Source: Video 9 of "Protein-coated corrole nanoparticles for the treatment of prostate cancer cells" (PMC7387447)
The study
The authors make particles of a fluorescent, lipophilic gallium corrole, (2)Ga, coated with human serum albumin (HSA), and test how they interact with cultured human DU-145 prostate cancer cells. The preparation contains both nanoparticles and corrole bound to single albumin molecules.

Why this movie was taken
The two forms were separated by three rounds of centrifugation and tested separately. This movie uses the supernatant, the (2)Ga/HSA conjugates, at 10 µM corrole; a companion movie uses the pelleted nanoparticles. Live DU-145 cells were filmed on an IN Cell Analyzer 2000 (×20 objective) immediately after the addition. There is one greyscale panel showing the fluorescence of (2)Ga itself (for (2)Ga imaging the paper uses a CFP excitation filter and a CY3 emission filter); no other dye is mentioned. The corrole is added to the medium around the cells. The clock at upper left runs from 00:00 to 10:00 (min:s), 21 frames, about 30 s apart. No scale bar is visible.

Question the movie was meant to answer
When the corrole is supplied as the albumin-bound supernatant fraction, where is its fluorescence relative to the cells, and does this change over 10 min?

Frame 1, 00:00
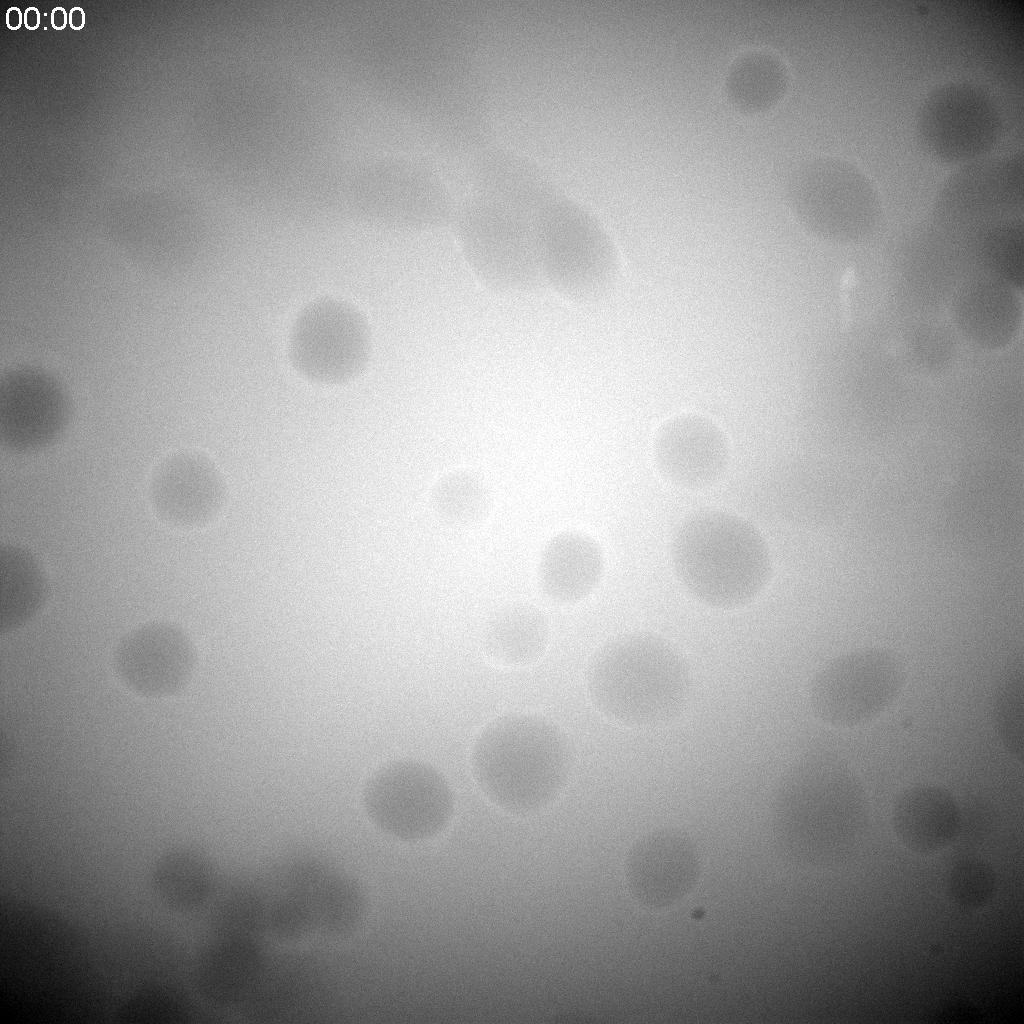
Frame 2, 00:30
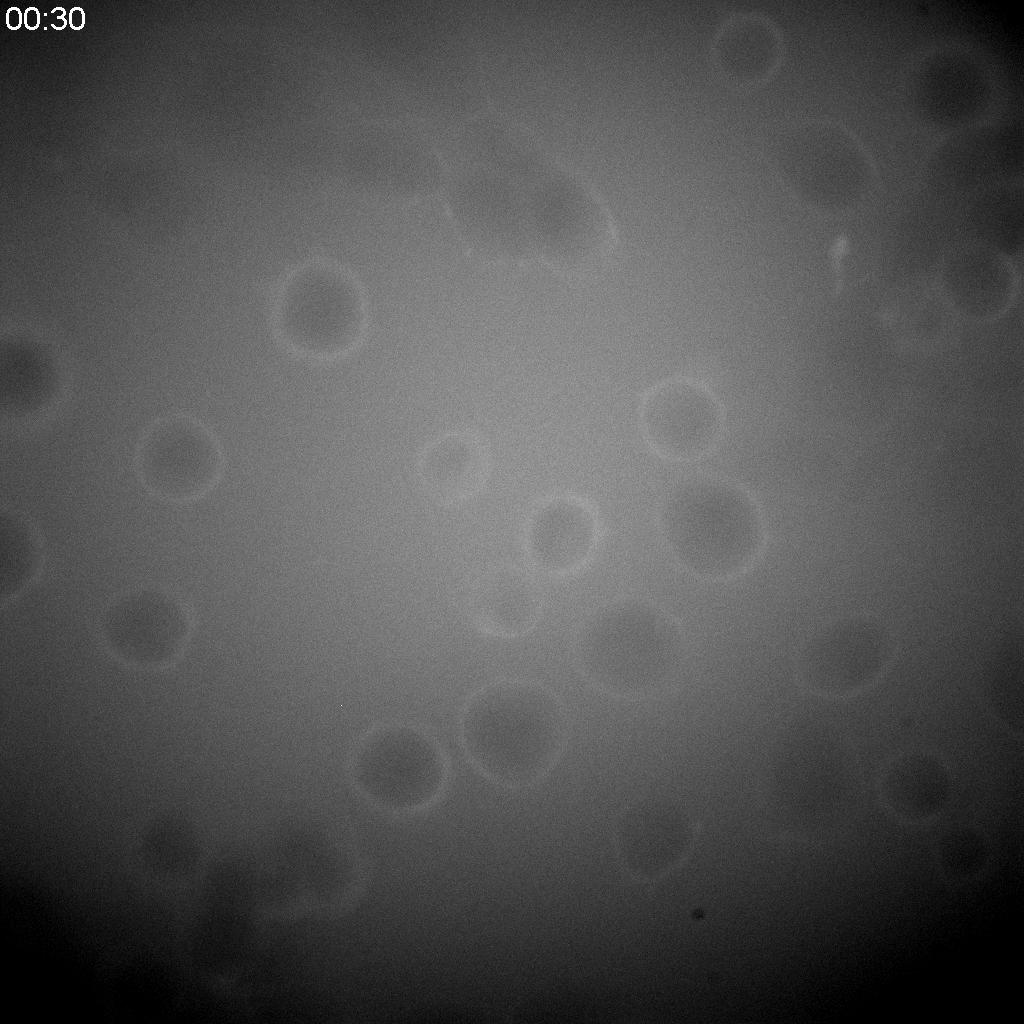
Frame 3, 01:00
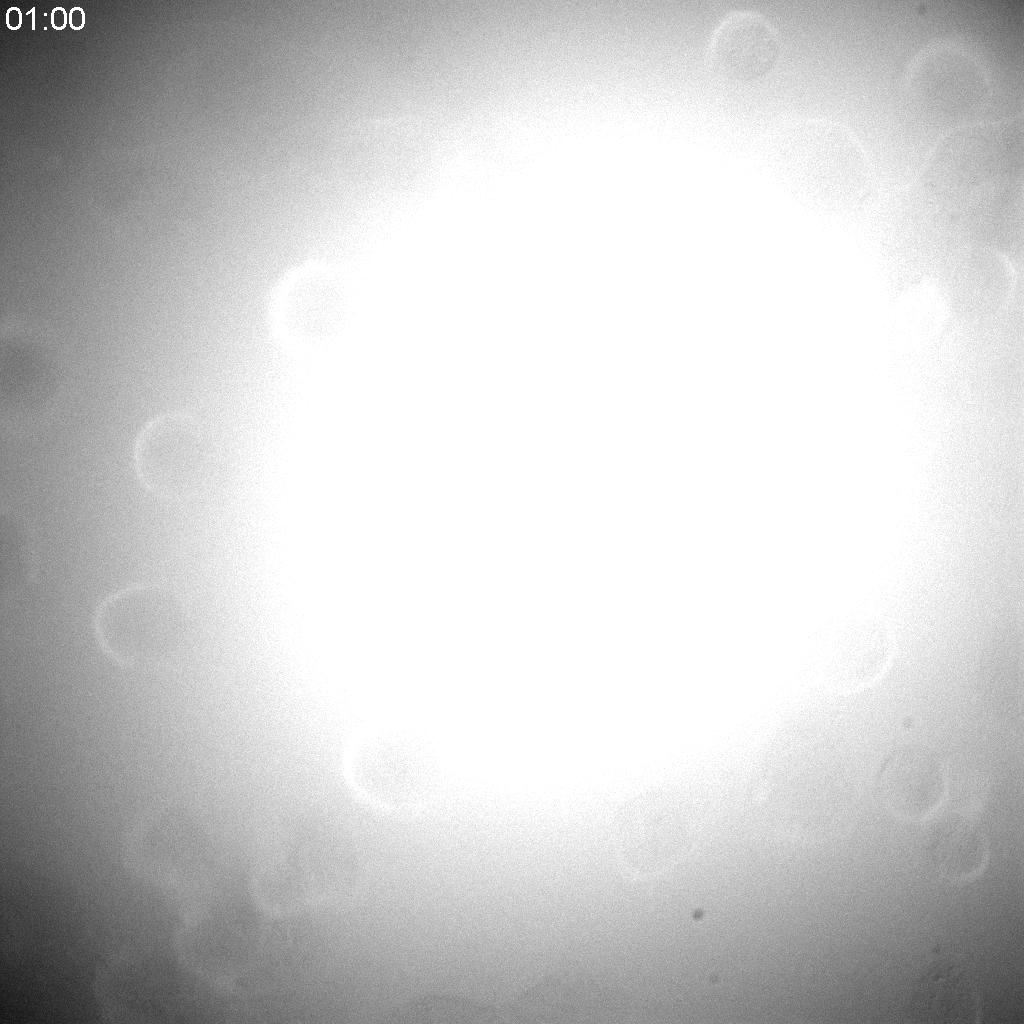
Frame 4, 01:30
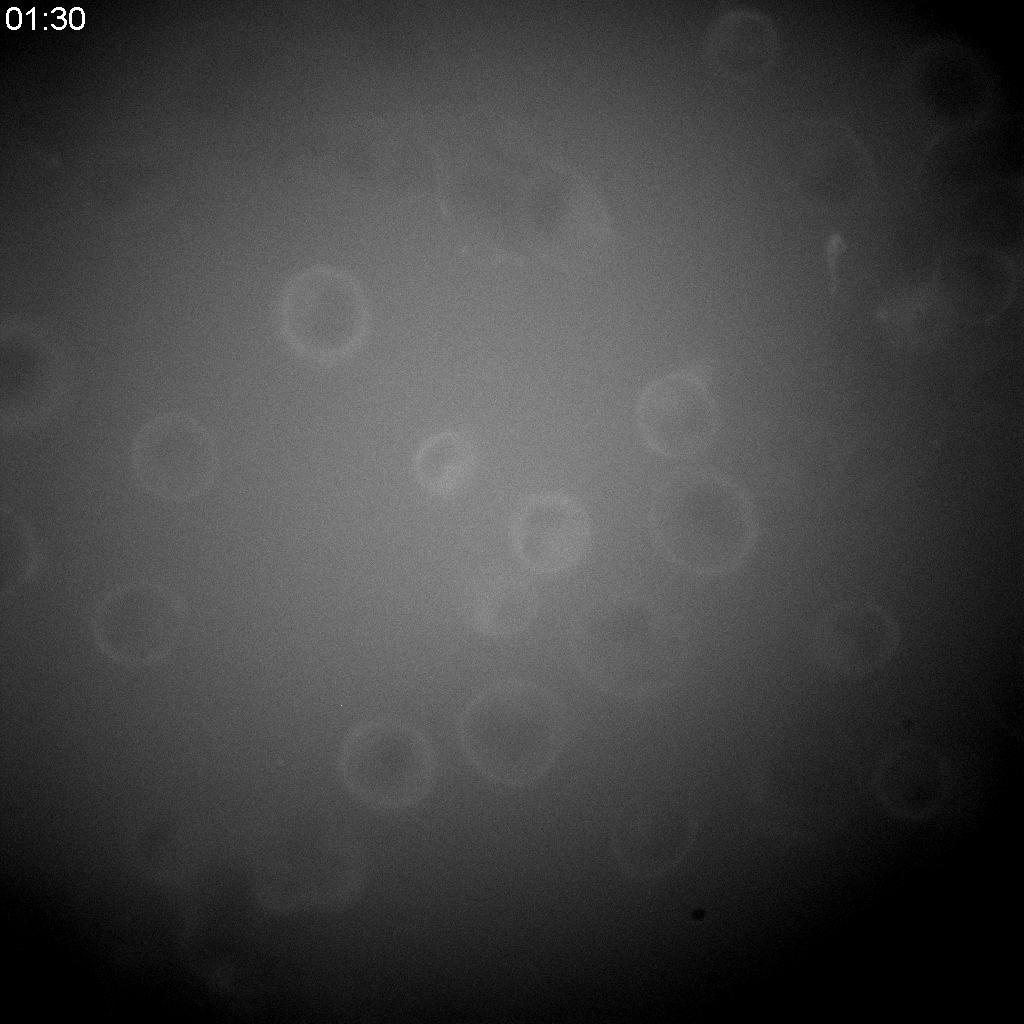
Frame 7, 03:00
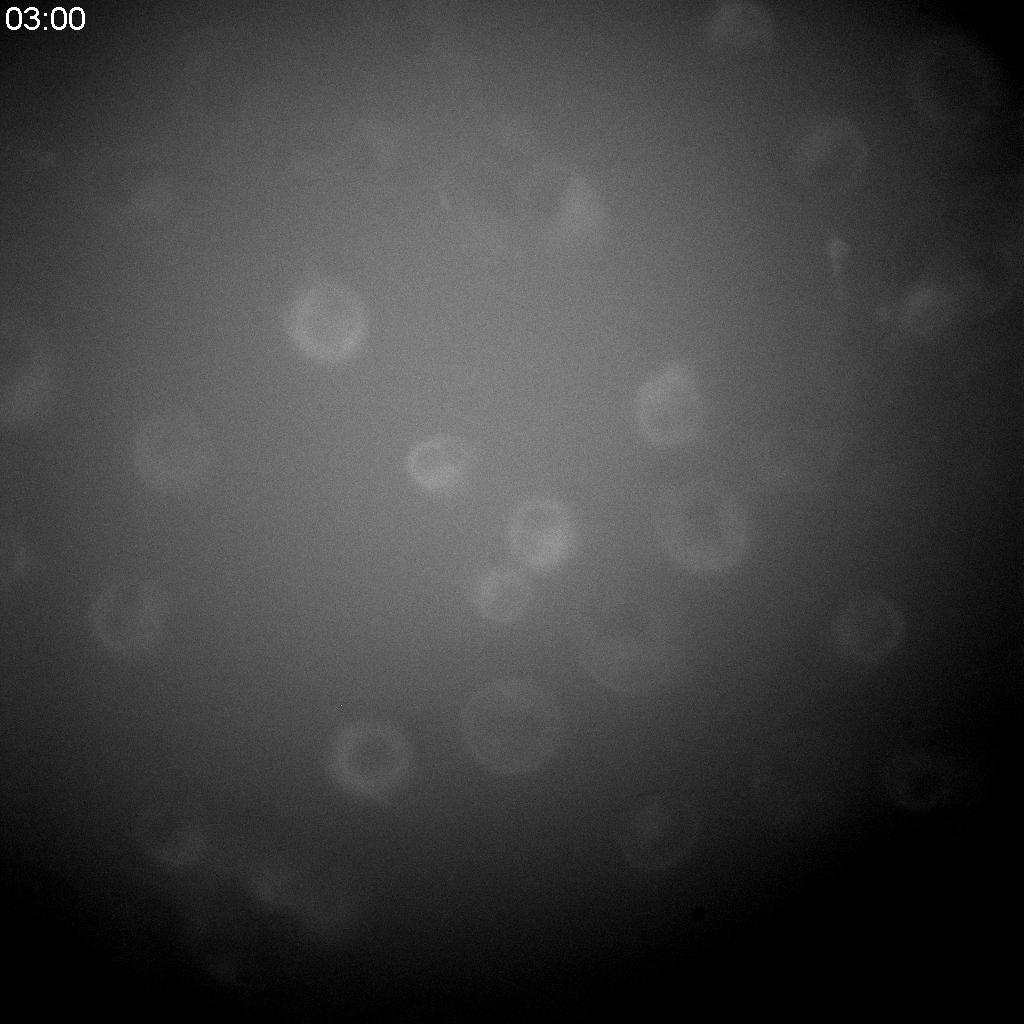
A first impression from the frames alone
Corrole signal goes to the cell edge first, then fills the cell, within about 3 min. Seen: dark silhouettes at 00:00, nearly complete bright rims at 00:30 and 01:30, then cells brighter than the adjacent medium by 02:00-03:00, filled diffusely without resolved spots. Known: albumin cannot diffuse through an intact plasma membrane, whereas a lipophilic molecule can partition into it. Inference: corrole probably leaves albumin, loads the plasma membrane, then spreads to internal membranes, so albumin acts as a fast donor and not only as a carrier. Counter-reading: refraction at round cells or a focus shift could make early rims, and the 01:00 crescents on the outward side look partly optical. Those effects do not easily explain the lasting reversal from darker to brighter than the medium.

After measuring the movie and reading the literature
Albumin-carried dye coats cells, then fills them
A fluorescent drug carried on blood albumin lit the edge of 12 of 14 measured cancer cells by half a minute and the inside of all 14 by two minutes, a sequence the source paper already reports for this very movie.

The observation holds in this one field. At 00:00 all 14 measured DU-145 cells are dark holes in bright medium. At 00:30, 12 of 14 have a rim above empty-field noise; at 01:30, 8 of 14 and from 02:00 all 14 are brighter inside than the medium. Median interior contrast runs -21, -8, +1, +5, +9, +11 grey levels at 00:00, 00:30, 01:30, 02:00, 02:30 and 03:00. By 03:00 the interior exceeds the rim in 12 of 14. Two parts of the first reading need changing: 01:00 is 32% saturated, and filling is often an inner ring with a darker core.

The decisive test was not available: nobody labelled the albumin of this supernatant fraction, and no membrane marker was used. The nearest controls use mixed nanoparticles. There, in one field, corrole is brighter inside 117 of 120 cells by the fifth frame, while no FITC-dark cell is positive in the albumin channel in any sampled frame and no albumin rim appears. Cells were detected as FITC-dark, and some bright objects do appear late in that channel. Confocal HSA-FITC shows no bright shell to 19 min and filling of a few cells later. In Fig S6, cells given the poorly taken-up (2)H3 stay dark without clear bright rims. Optics is therefore unlikely as the main cause, although the field shifted just as the rims appeared.

Filling repeats in 3 of 3 other corrole movies; rim before filling is resolved in 2 of 3. The pellet looked slower (4 of 9 cells at 03:30, 9 of 9 at 07:00), but one field each makes this only a lead.

Seen: edge first, interior next. Inferred: loading of the plasma membrane, spread to internal membranes, albumin left behind. That albumin is a spontaneous fast donor is not established. The paper reports very slow extraction into organic solvents, saturable binding, blockade by excess HSA and no entry at 4 C, and argues for binding-dependent release. Light-induced damage may contribute and was not tested.

Novelty: none for the main claim. The Results state, for Videos 8 and 9, 'initial membrane binding followed by fast partitioning into the cells'. The abstract gives membrane intercalation, and Fig 5C plots the reversal for the mix. Other albumin or corrole-carrier papers I opened favour endocytic, receptor or lysosomal routes. What is added here is only measurement.

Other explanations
1. Refraction or focus makes the rim (10% as whole cause). For: the field shifts at the same step that rims appear, and 00:00 edges look soft. Against: no bright rims on HSA-FITC silhouettes; in Fig S6 cells with poorly taken-up (2)H3 stay dark without clear bright rims to 10 min (still image only, x40 per legend, not measured). Cannot explain the lasting reversal in 14/14 cells.

2. Whole albumin-corrole complex binds a receptor and is endocytosed (10%). For: Kd about 9 uM, HSA competition, no internal signal at 4 C. Against: inside in 2 min, no spots resolved, HSA-FITC excluded far longer, inhibitors raise uptake. Receptor binding followed by corrole release is the authors' model and is compatible with the best explanation.

3. Membrane damage or phototoxicity lets complex leak in (10%; may contribute). For: (2)Ga is a photosensitiser excited in every frame, and the paper reports calcium rise at about 90 s; bright objects appear in the late HSA-FITC frames of Video 11 and whole-cell filling in a few cells of Video S8 (0% bright area to 19 min, 0.17% at 24 min, 0.95% at 29 min). Against: at 2-3 min, when corrole has filled the cells, HSA-FITC is still excluded. No low-light control was available.

4. Bleaching or gain change (under 5%). Neither alone can lift the interior above the medium.

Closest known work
Nearest: PMC7387447 (source, opened): same observation for the same movie and nearly the same mechanism, adding a putative receptor and arguing against passive diffusion. Left as new: only the numbers (rim and interior time courses, matched albumin counts) and an untested supernatant/pellet timing difference.

PMC6381154 (opened, passages): same group, DU-145 with an earlier (2)Ga (different corrole), fast uptake, ER and lysosome localisation, endocytosis suggested; no rim-then-fill sequence in passages read.

PMC9855801 (opened, passages): temoporfin on HSA, flow cytometry at 45 min, attributed to receptor-mediated HSA uptake; no time-lapse.

PMC8874758 (opened, passages): Zn-pheophorbide-HSA; lysosomal route proposed, free drug entry through the binding equilibrium considered likely; no membrane-first imaging in passages read.

PMC3133998 and PMC4129365: seen in search only, not opened.

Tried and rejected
- 01:00 crescents: rejected as evidence, 32% of pixels saturated.
- Late dimming as dye loss: not interpretable with changing display levels.
- Registration 2->3 failed on the saturated frame.
- Video 12 as a test of rim-before-fill: unresolved at 10x; its positive count also falls late (54/74 at frame 21).
- Video 8 contrast dips at frames 5-7 (-1.7, -6.2, -2.9), so its timing is rough.
- (2)H3 movie (MOESM30) would be the best optical control; not run because the five-movie limit was used. Fig S6 was inspected instead.
- Video S9 (confocal corrole paired with S8) not opened, same limit.
- Searches 28, 30, 34 and 35 gave no closer imaging of membrane-first loading from albumin.
- Correction to my first draft: the pellet count at 03:30 is 4/9 brighter inside, not 8/9.

